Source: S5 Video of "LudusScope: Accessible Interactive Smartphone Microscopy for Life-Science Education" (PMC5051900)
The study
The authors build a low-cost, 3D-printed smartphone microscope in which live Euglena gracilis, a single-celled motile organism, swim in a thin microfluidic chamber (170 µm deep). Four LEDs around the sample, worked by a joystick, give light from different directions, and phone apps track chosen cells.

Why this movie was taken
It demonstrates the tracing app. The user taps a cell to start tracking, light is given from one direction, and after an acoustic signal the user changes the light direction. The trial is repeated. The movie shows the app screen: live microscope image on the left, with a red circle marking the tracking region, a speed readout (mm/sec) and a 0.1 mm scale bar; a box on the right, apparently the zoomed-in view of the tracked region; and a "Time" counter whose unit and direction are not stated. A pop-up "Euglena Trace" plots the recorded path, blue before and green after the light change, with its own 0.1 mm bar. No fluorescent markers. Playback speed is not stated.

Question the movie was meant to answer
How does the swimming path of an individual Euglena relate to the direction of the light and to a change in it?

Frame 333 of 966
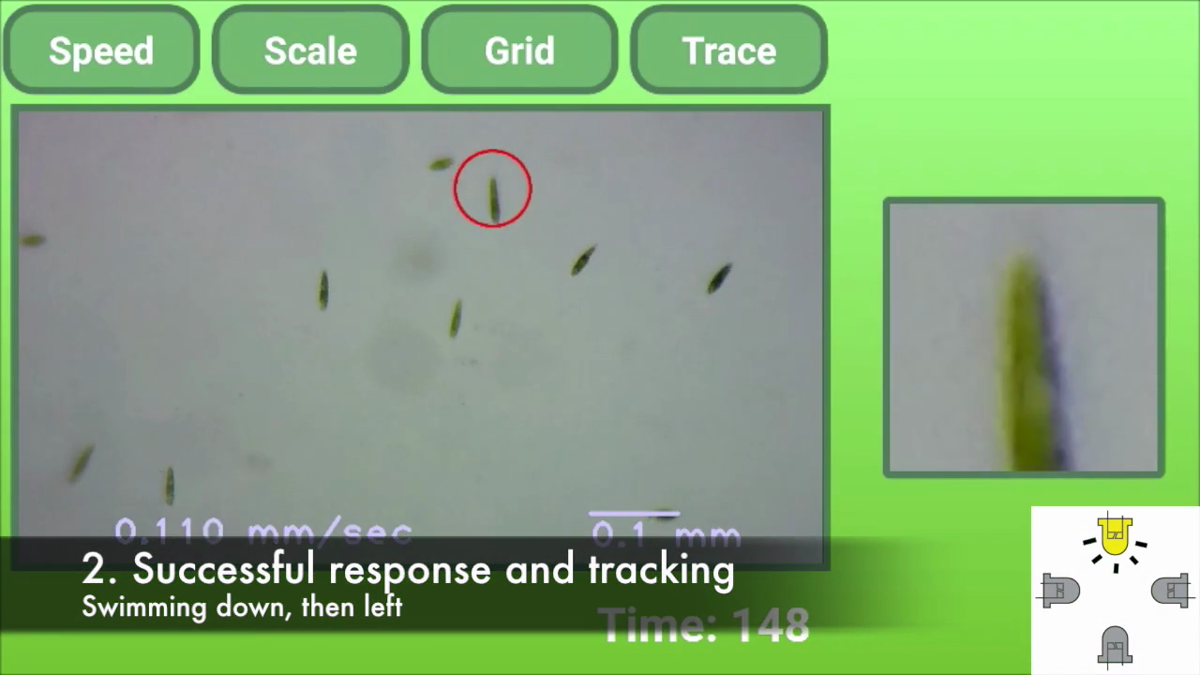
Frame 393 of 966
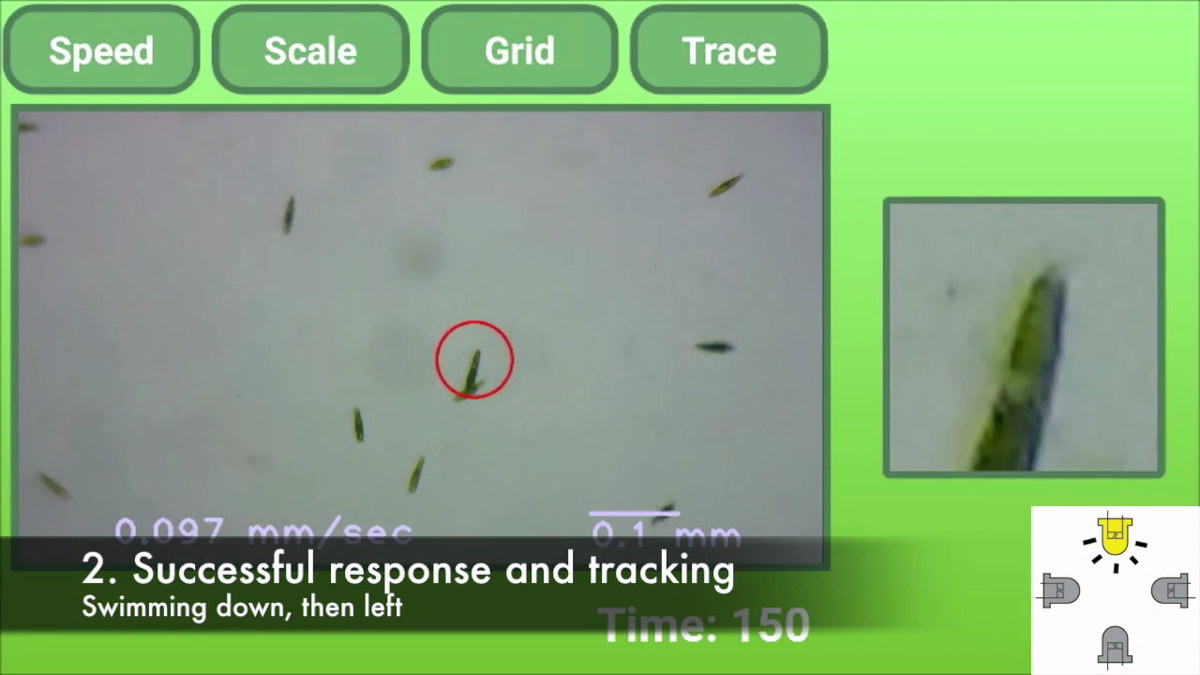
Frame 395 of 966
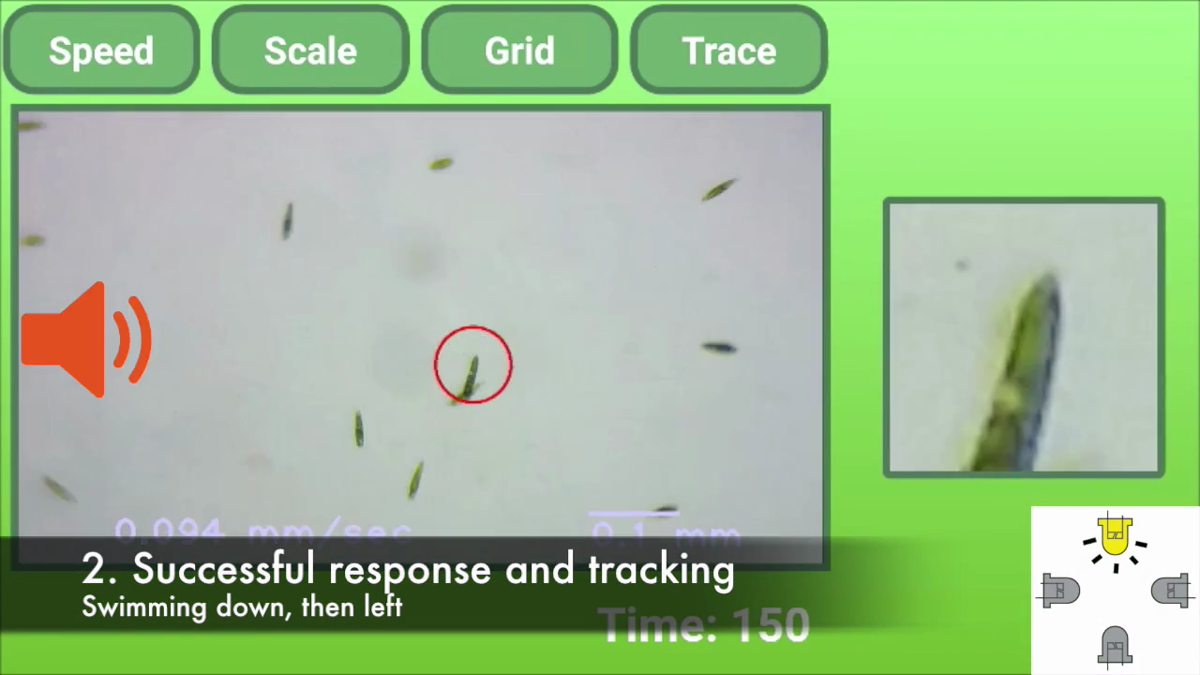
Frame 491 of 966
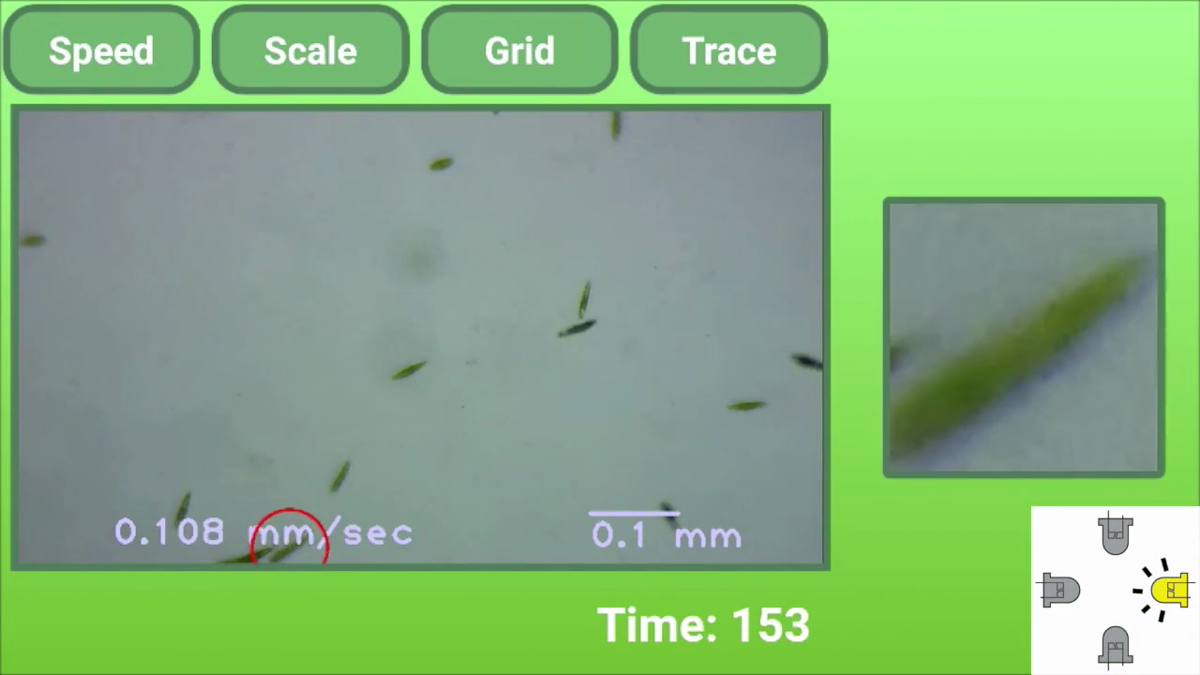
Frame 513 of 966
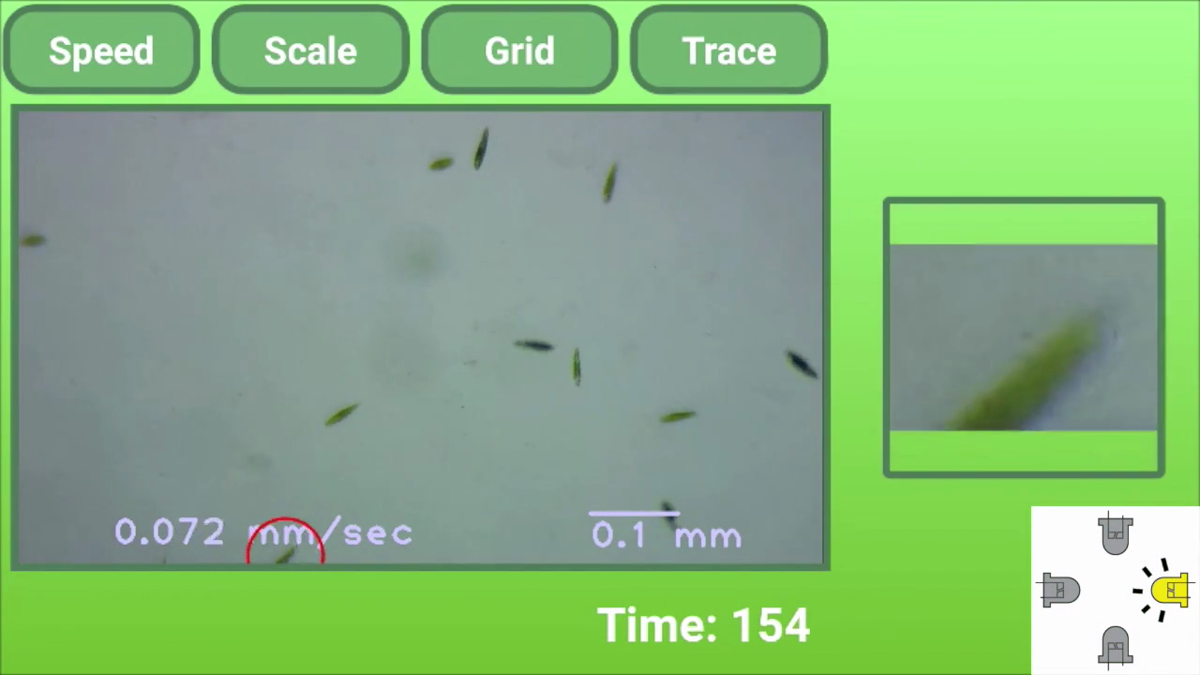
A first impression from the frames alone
A cell pivoting on the spot seems to freeze its orientation while the right lamp is on, and shifts again when the field dims. Seen: under the top lamp this cell barely moves but its axis differs from sheet to sheet (oblique at 330, near horizontal at 333, near vertical at 358 and 385, oblique at 393, shallow at 395 and 413). In every sheet from 440 to 550 under the right lamp (440, 468, 491, 495, 513, 523, 550) it holds nearly the same steep down-right axis. At 565, when the lamp diagram is gone and the field has dimmed, the axis has changed. The uneven sampling makes it unlikely that steady rotation merely looked frozen. The notes recorded the pivoting but not the arrest. Inference: a cell attached at one point may act as a natural held-cell assay, with its beat switching from a rotating to a steady mode as light direction changes. Jamming or chance are alternatives, and the scale bar partly covers the cell. The held axis is not parallel to the light, so this is not simple alignment.

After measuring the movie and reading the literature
One stuck Euglena stops spinning, then restarts
In one movie, one Euglena that stayed in place spun steadily, kept spinning for about 1.4 seconds after the lamp was changed, then held nearly one angle for almost four seconds and began turning again within a few frames of the light dimming; whether light caused either change is untested.

The tests that would show light control, many held cells with timed steps in direction and intensity and a visible flagellum, cannot be run on these files. The one available, a shared turning response among other cells at the dimming, was negative. What follows is one cell with one arrest and one restart.

In trial 2 a Euglena beside the scale bar spins on the spot in one sense at about 6.3 degrees per frame, roughly half a turn per second, never dwelling more than 6 frames within 17 degrees before the lamp changes. At frame 395 the field brightens, but the cell spins on at the same mean rate for another 42 frames with one short pause. At about 437 it stops. For some 114 frames (3.8 s) its axis stays near 70 degrees, wandering over 17 degrees, and its centre moves less than half a pixel SD. A fixed oval measured the same way varies by only 0.5 degree SD, so part of that wandering may be real. Around 551-553 the field dims and the axis turns again in the old sense. The turn (22 degrees in 6 frames) exceeds anything inside the arrest (13.5), but 5 degrees had already accrued one decoded frame before the dimming shows, so the order is unresolved. Neighbours swim throughout and no splice is visible.

A free cell beating forward would have left, so the cell is probably held or its flagellum quiet. It passed the same angle earlier without stopping, which weakens but does not exclude jamming. A change between known flagellar states is the likeliest account: pipette-held Euglena switch between turning and swimming beats on light steps, and also spontaneously (PMC11588070); on-site rotation switched by light is established (PMC5325543).

The evidence for light as cause is thin. The stop lags by 1.4 s, whereas the published bright-light response is a start of turning within 0.23 s, so the sign is reversed. Lamp direction and intensity change together, and the joystick is analog. A free cell under the same steady lamp also turned and then held its axis for 32 frames. Coincidence with the dimming is about 5% by a post hoc count.

None of four other movies repeats it, and none tests it fairly. The paper's passages, Fig 4, S2 Fig and supplements examined do not mention it. Verdict: a real single-cell event, a possible new case of known two-state behaviour, cause undetermined.

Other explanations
Rivals 1 and the light account both fall under 'change of flagellar state'.
1. Spontaneous beat switching unrelated to light (about 35%). For: known in held cells under constant light; the free cell in the same field dwells up to 32 frames under steady lamp. Against: restart lies near the dimming (a +/-3 frame window in about 120 frames is roughly 5%, post hoc, chosen after seeing the event).
2. Mechanical jamming on debris or wall (about 25%). For: centroid locked under 0.5 px, one end pale and defocused. Against: no stop at this angle on earlier passes; slow wobble well above the noise control.
3. Phototactic alignment (under 5%). Axis about 70 degrees from horizontal while the tracked neighbour swims obliquely down-left.
4. Frozen display, splice or aliasing (under 2%). Other cells move and every decoded frame agrees.
5. Transient freezing at light-off (Ozasa 2014, seen only as a reference inside PMC5325543). Wrong sign: here dimming accompanies the end of the arrest.

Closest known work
Nearest: PMC11588070 (Tsang & Riedel-Kruse 2024; opened, passages read). Same: spatially fixed Euglena switch between swimming and turning beats on light steps and, stochastically, in constant light. Step-up actuation 0.23 s, step-down 1.0 s, back-relaxation about 25 s. Differs: micropipette, resolved flagella, n=15; high-light cells turn on step-up, low-light cells on step-down.
PMC5325543 (Ozasa et al. 2017; opened, passages read). Same: on-site rotation switched by light; brief freezing when light ends. Differs: rotation occurs in strong light and ends when light is removed (opposite sign); cells that stopped moving were excluded.
PMC5680276 (tethered human sperm; abstract only): rotation round a tether set by beat asymmetry; other cell and cue.
Left as new: only the single arrest-and-restart of whole-body spin in an apparently held cell, with the reversed order relative to brightness.

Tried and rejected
Aliasing, frozen display, splice: rejected. Pre-existing sticking angle: not supported. Lamp alignment: rejected. Shared turning response at the dimming: not found. First oval noise control failed (13-px fragment) and was redone; the oval's own 321-393 values (SD 45) are unusable, probably because the passing tracked cell and circle entered the box. Spinners in S3 and S8 and the slow stuck cell in S4: no repeat. S8 spinner angles were sampled every 4th frame and may be aliased, so they count weakly. Chance estimate of 5% is post hoc.

